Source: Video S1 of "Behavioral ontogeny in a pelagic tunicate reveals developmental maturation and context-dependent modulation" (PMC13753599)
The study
The authors film the planktonic tunicate Oikopleura dioica as larvae, juveniles and adults (inside or outside the mucous filter-feeding house), track body parts with DeepLabCut, and compare posture, swimming and use of the arena between stages and contexts.

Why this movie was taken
It is the example recording of the larval stage. Larvae come from controlled fertilisations of a laboratory culture founded from wild animals, kept at 13 °C and recorded at about 7-8 h post-fertilisation. They are untreated and unlabelled; no fluorescent marker is used. Many animals share one circular agarose arena, 10 mm across and 3 mm deep, filled with filtered sea water. A monochrome camera views it under 850 nm infrared light; in this file animals look dark on a grey background. Single panel. Recordings were made at 30 frames per second for 10 min; the file's playback speed and excerpt are not stated. No clock or scale bar is visible.

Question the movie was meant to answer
How do larvae at this stage move, how often, along what paths, and how much of the arena do they use?

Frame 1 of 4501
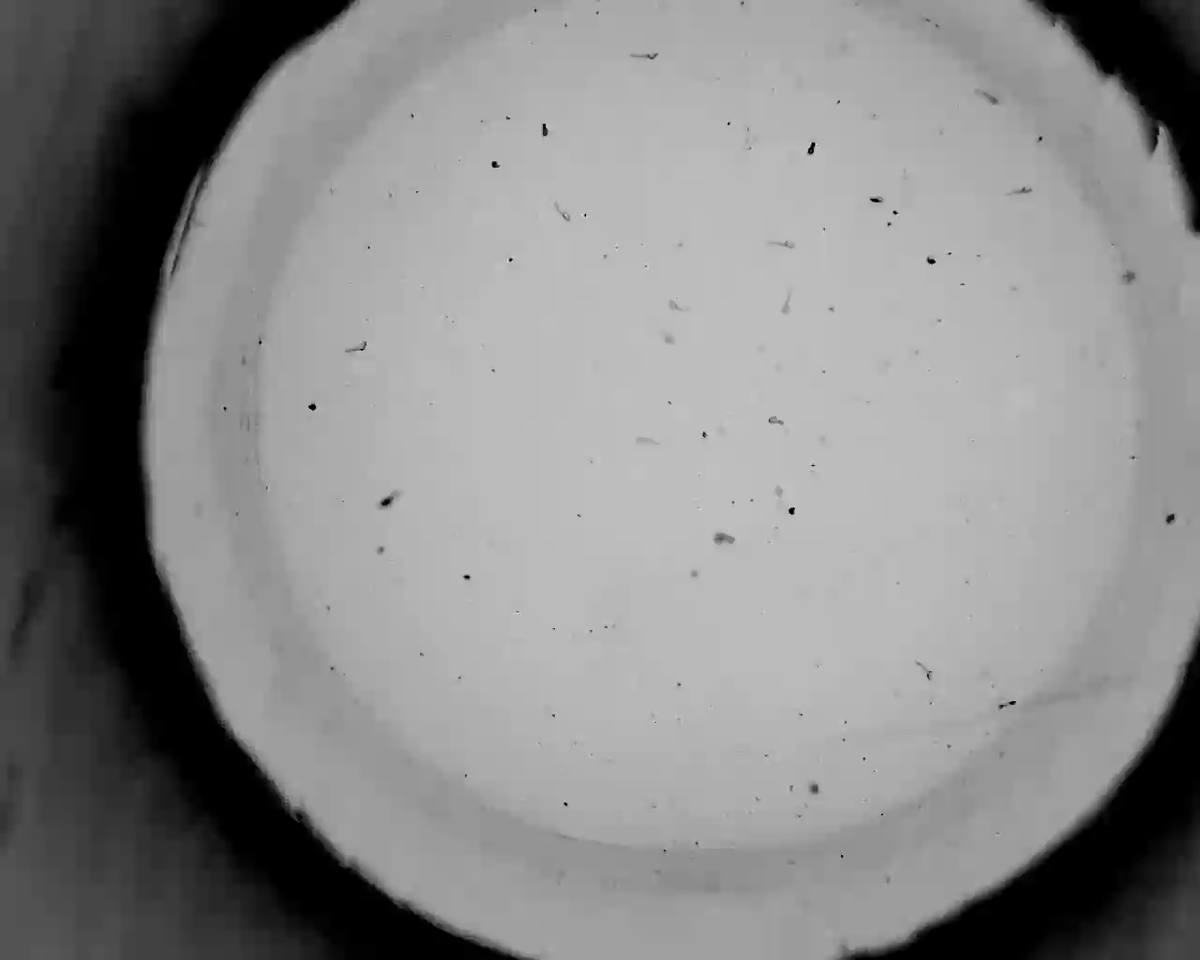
The animals are hatched *Oikopleura dioica* larvae, each a compact trunk with a muscular tail. In this species the tail carries a notochord flanked by a row of muscle cells on each side and served by a nerve cord with a caudal ganglion. Alternating contraction of the two sides bends the tail against the notochord and pushes the larva along. At 7-8 h the trunk organs are still forming. From other work, larvae at this age neither feed nor have a house, so they live on yolk, and swimming probably reflects a motor circuit that is still maturing. The recording asks how often that circuit fires, what paths result, and how much of the arena the larvae cover.

Here a dozen or more larvae are scattered through the arena, recognisable by a darker trunk and thin, paler tail. They point in many directions, with no common heading or obvious crowding at the wall. Some tails are straight and others sharply angled to the trunk, which could be a bend caught mid-beat or a held posture. Several larvae are blurred, so they probably lie at different depths in the water. The compact dark bodies without a tail may be unhatched or arrested embryos, larvae seen end-on, or debris. One frame cannot show who is swimming; displacement will tell.

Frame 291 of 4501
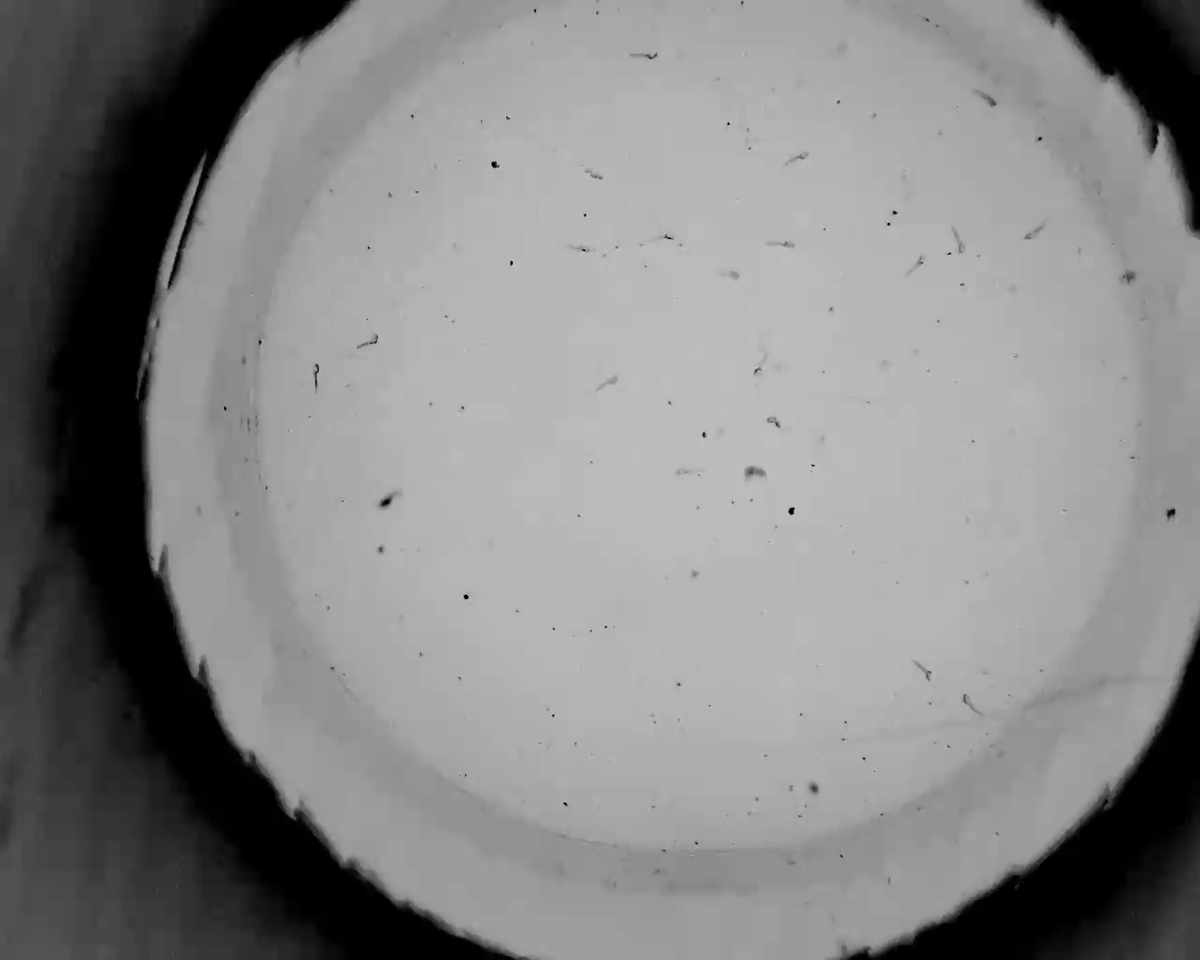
Larvae already fire short swimming bouts in this first stretch: about a dozen can be followed here, so the motor circuit is active from the start. A central larva swings round in an arc of several body lengths, one in the upper right turns and moves about one and a half lengths, and one of the left-hand pair turns slightly. Each stops within a few tens of frames and then rests.

Several compact bodies were larvae viewed along their long axis. The one near the left wall lengthens slowly as it swings into view, then jumps more than a body length late in the interval; another in the upper left also lengthens, then swims about two and a half lengths. The slow lengthening fits passive tilting as larvae sink or settle, and the jump fits tail beating, so the two can be told apart by speed.

A blurred body near the centre and a darker compact one travel two to three lengths at an even pace with little change of posture, which fits drift in a slow current. Resting larvae often keep their trunk-tail angle, favouring a held posture over a stroke caught mid-beat.

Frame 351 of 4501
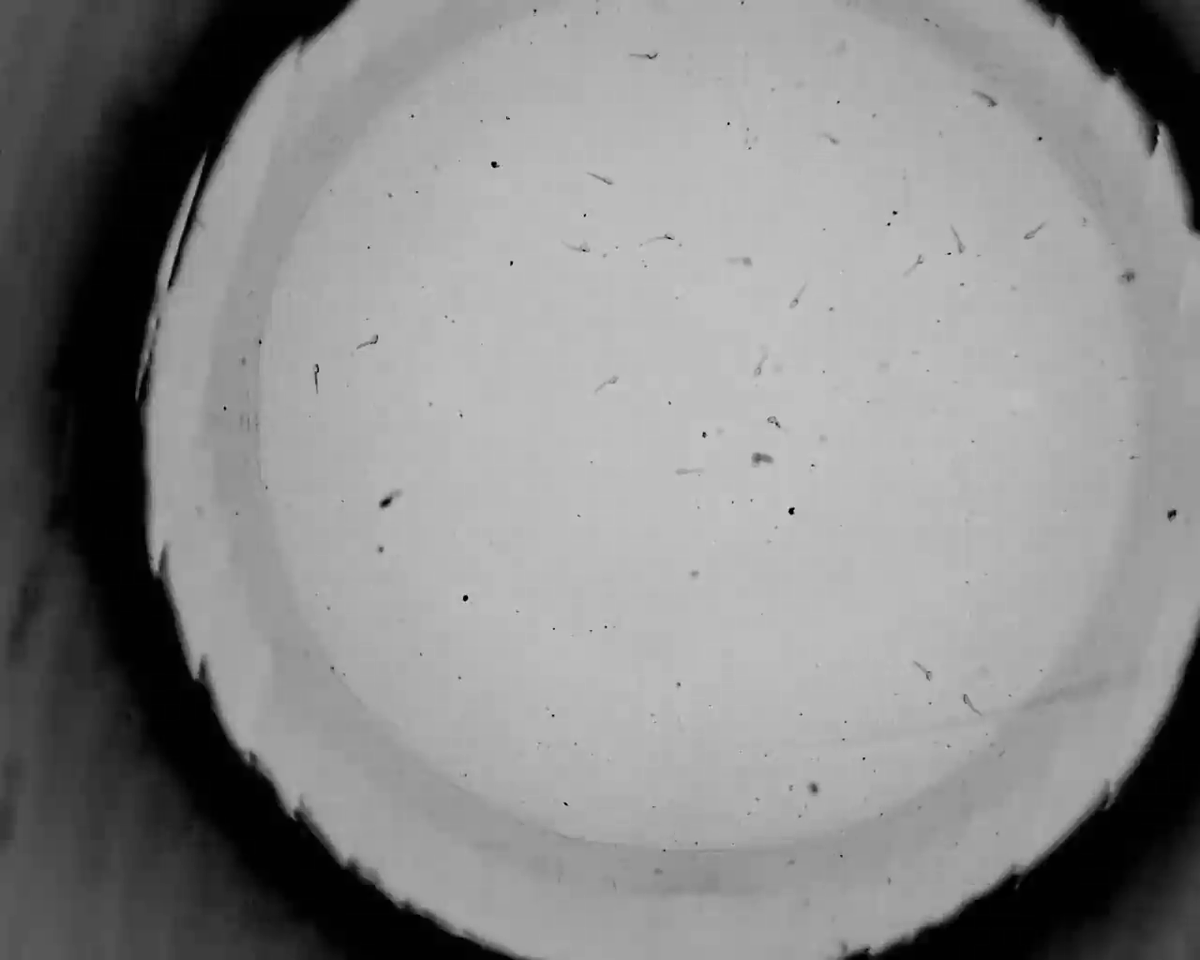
Two larvae in the upper half of the arena fire short swimming bouts while most of the group rests, the same intermittent motor output seen earlier. One, just right of the arena's midline, holds its place, then travels about two body lengths in roughly 20 frames. It ends at a steep angle to its old heading and stays there. Later, a neighbour nearer the top turns and makes a similar sudden shift, still under way and blurred as the interval ends, so it has probably changed depth too. Their former places are empty, making these the simplest matches.

Abrupt displacement from rest fits a brief train of alternating tail-muscle contractions, probably started by the caudal circuit and soon stopped; the strokes themselves are not resolved, nor is any trigger. By contrast, two blurred bodies in the central arena creep the same way by similar small amounts with little change of posture, strengthening the case for drift. Most others, including the pair near the left wall, keep place and tail angle.

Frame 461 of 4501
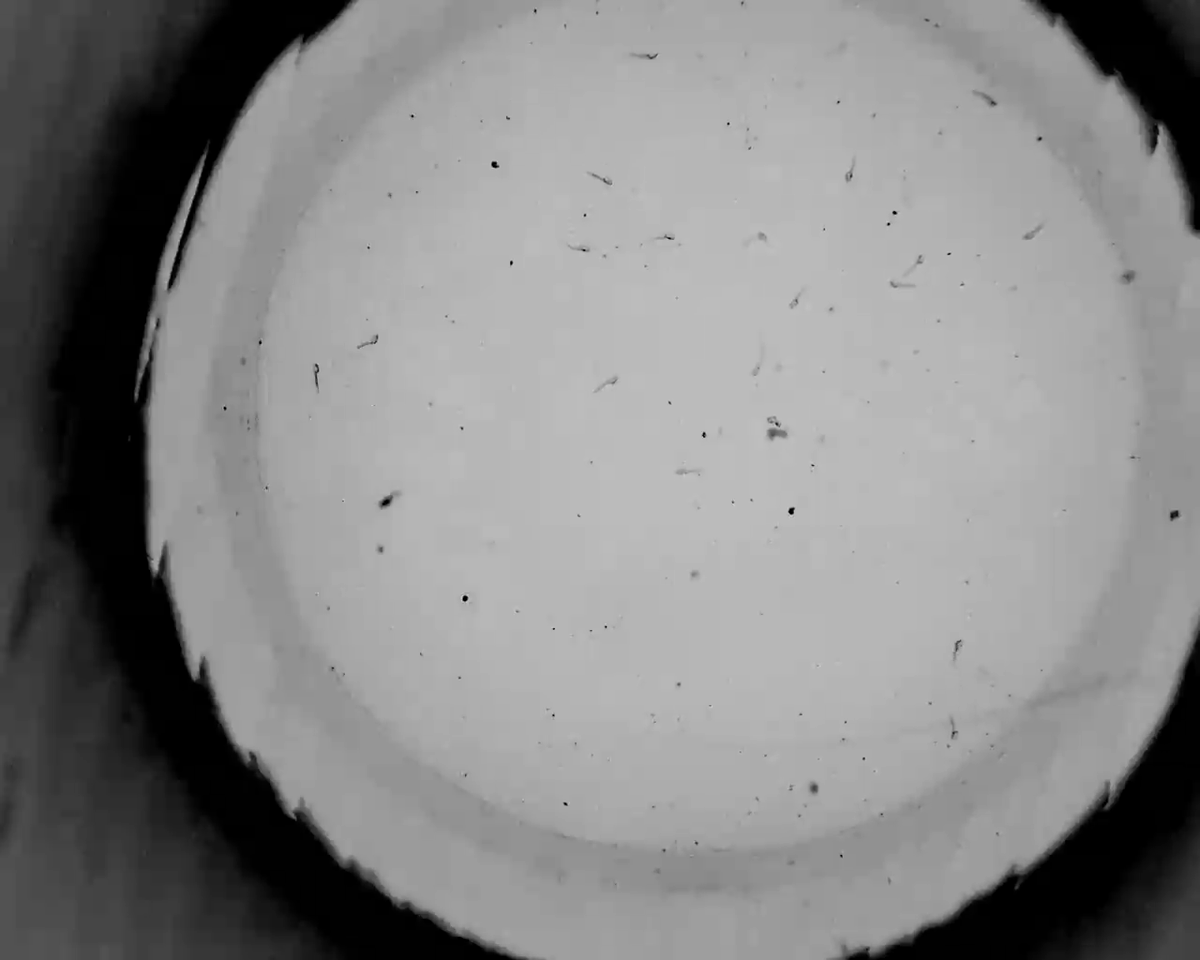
Four larvae fire short swimming bouts separated by rest. Near the top, the larva that was swimming as the last interval closed turns steeply downward, comes into sharp focus and stops, so this is the end of that bout, not a new one. In the lower right, one larva leaves its partner and moves about two body lengths in some 25 frames, then stops. The partner holds still until the last 15 or so frames, then swims off in nearly the opposite direction. A larva in the upper right curves through about two body lengths and ends nearly horizontal.

The separate onsets and differing headings suggest internally generated trains of tail contraction more than a shared flow. The last two start within about 15 frames of each other, so a common stimulus is possible, but most larvae did not respond. During the lower-right bout the tail looks banded, probably several stroke positions blurred together, while the trunk leads.

Two blurred bodies, one central and one higher, keep creeping the same way, which still fits drift; the central one now overlaps a sharper larva, probably at another depth. The left-hand pair remains quiet.

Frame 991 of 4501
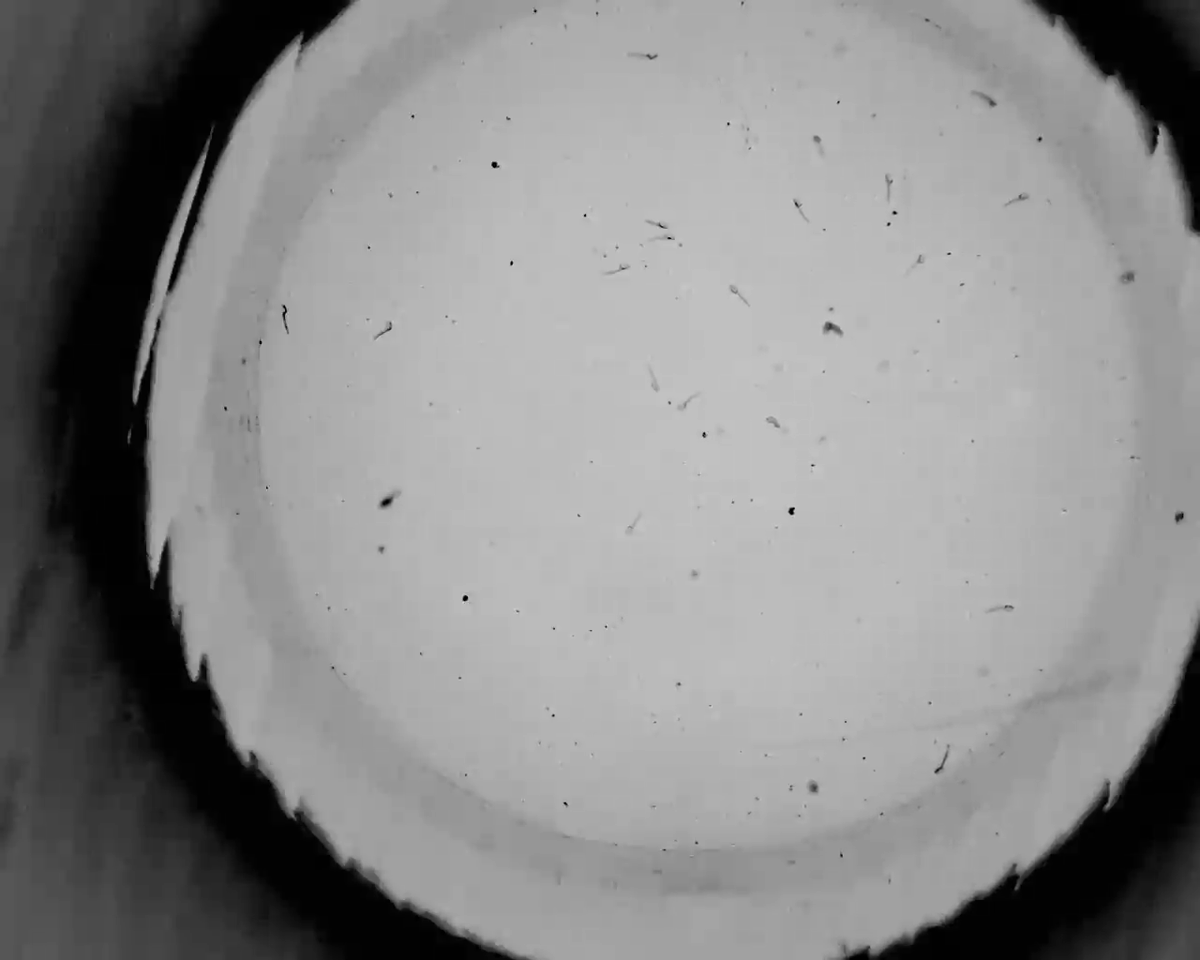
Short bouts recur across the group, each larva firing on its own schedule and then resting, and several have now fired often enough to suggest a rhythm. The left-hand larva away from the wall turns slightly twice, about 340 frames apart, and its last turn before this was also about 340 frames earlier. Its neighbour swims a little over two body lengths toward the wall and holds its new pose for the remaining 350 frames or so. Of the lower-right larvae, the lower moves about 440 frames after its last bout and the upper, near the end, about 460 after its own. An upper-right larva and a central one also swim again after roughly 380 and 430 frames. Separate periods in close neighbours favour a pacemaker in each animal, probably in the caudal circuit, over a shared stimulus.

Two larvae near the upper wall never move. One dark, compact central body advances evenly, leaving behind the sharper larva it overlapped, which supports drift at another depth.

Net travel is mostly one to three body lengths, and the lower-left arena remains almost unused: brief bouts separated by long rests change heading and place without carrying larvae far.

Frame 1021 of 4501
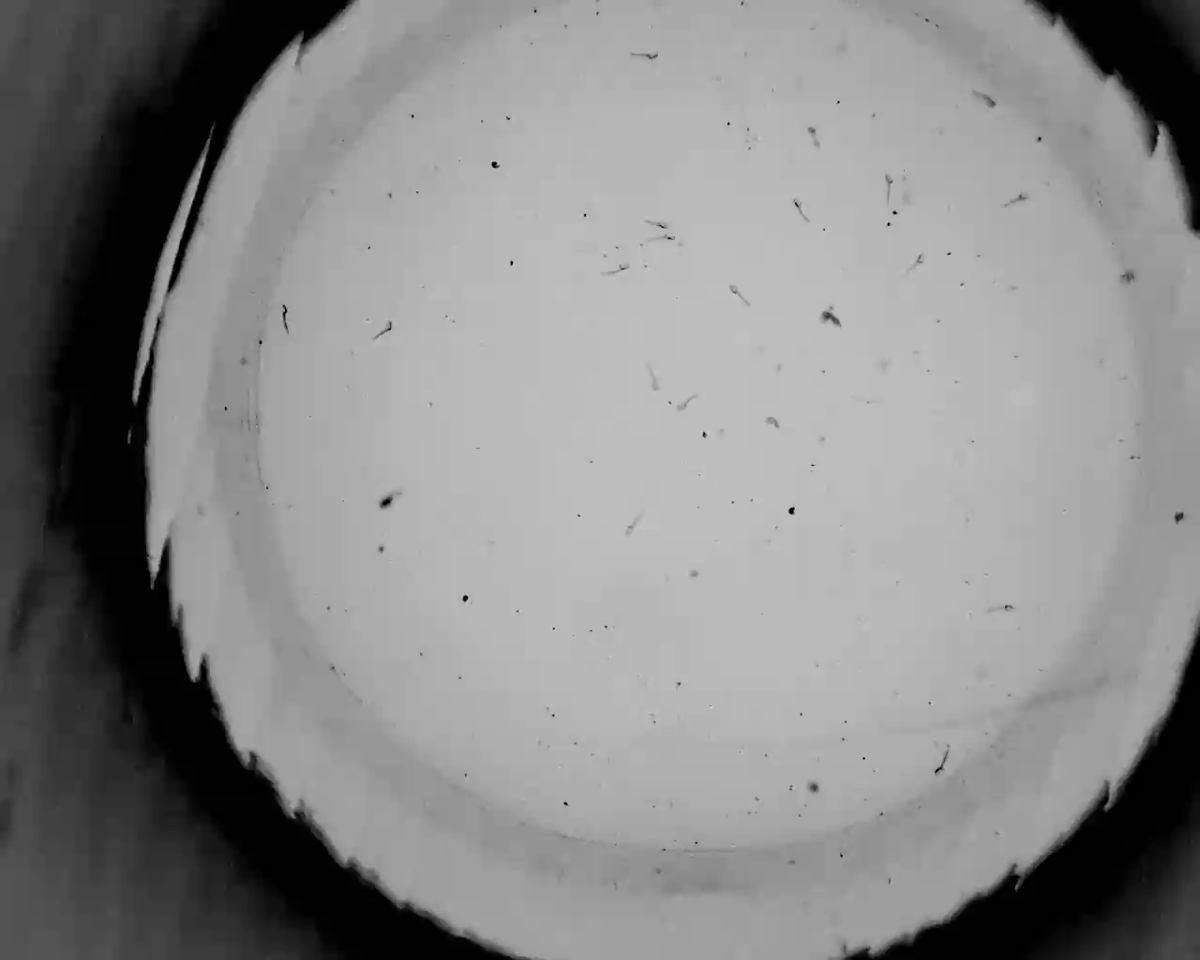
Nearly all the larvae are resting between bouts, and none visibly makes the abrupt move of a body length or so seen earlier. Both left-hand larvae, the lower-right pair and the central larvae keep their positions and trunk-tail angles, so a tail bent at rest looks like a held posture rather than part of a stroke. This pause of 30 frames is too short to measure bout rate, but it fits brief trains of tail contraction separated by longer motor silence.

The dark, compact central body is the main exception. It creeps toward the top in small, even steps and tilts slightly. A larva in the upper arena shifts a similar small distance the same way. Their matching movement favours slow drift, although weak tail flexing could contribute. Neighbours do not move with them, perhaps because they rest on the agarose or lie in slower water. That depth explanation is a guess, since several blurred bodies also stay put.

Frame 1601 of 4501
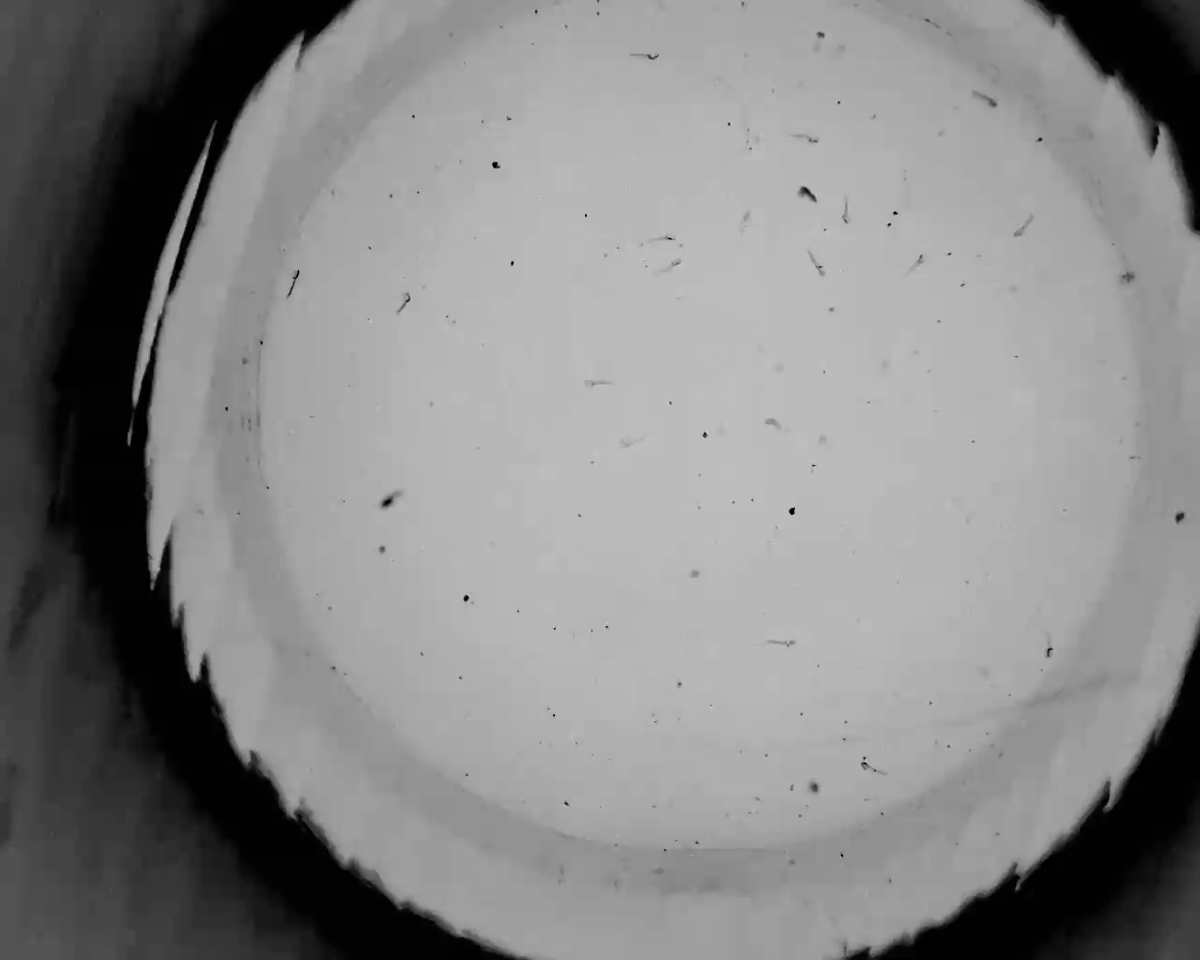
Bouts resume, staggered across the group, and the rhythm within each larva holds. In the left-hand pair the larva nearer the wall moves about a body length first; its neighbour shifts half a length some 20 frames later, then fires again alone about 370 frames on. Since that neighbour has kept a 340-370 frame interval throughout, the near-coincidence is probably chance. In the lower right, the lower larva curves through about three lengths and the upper, some 70 frames later, through about two. A larva in the lower centre travels about four lengths, rests nearly 490 frames, then swims as far again on a new heading.

The upper-right larva fires twice, about 425 frames apart. Its bouts are not pure turns: it swims a tight arc and ends less than a body length from where it began. An uneven beat on the two sides of the tail, or a bent trunk-tail posture acting as a rudder, could curve the path.

The two larvae near the upper wall remain still. The compact dark body climbs steadily past resting larvae, fitting passive transport at another depth; it may not be a larva. A larva swims away just after it draws alongside, and a second one nearby leaves within about 15 frames, so contact or local flow could have played a part.

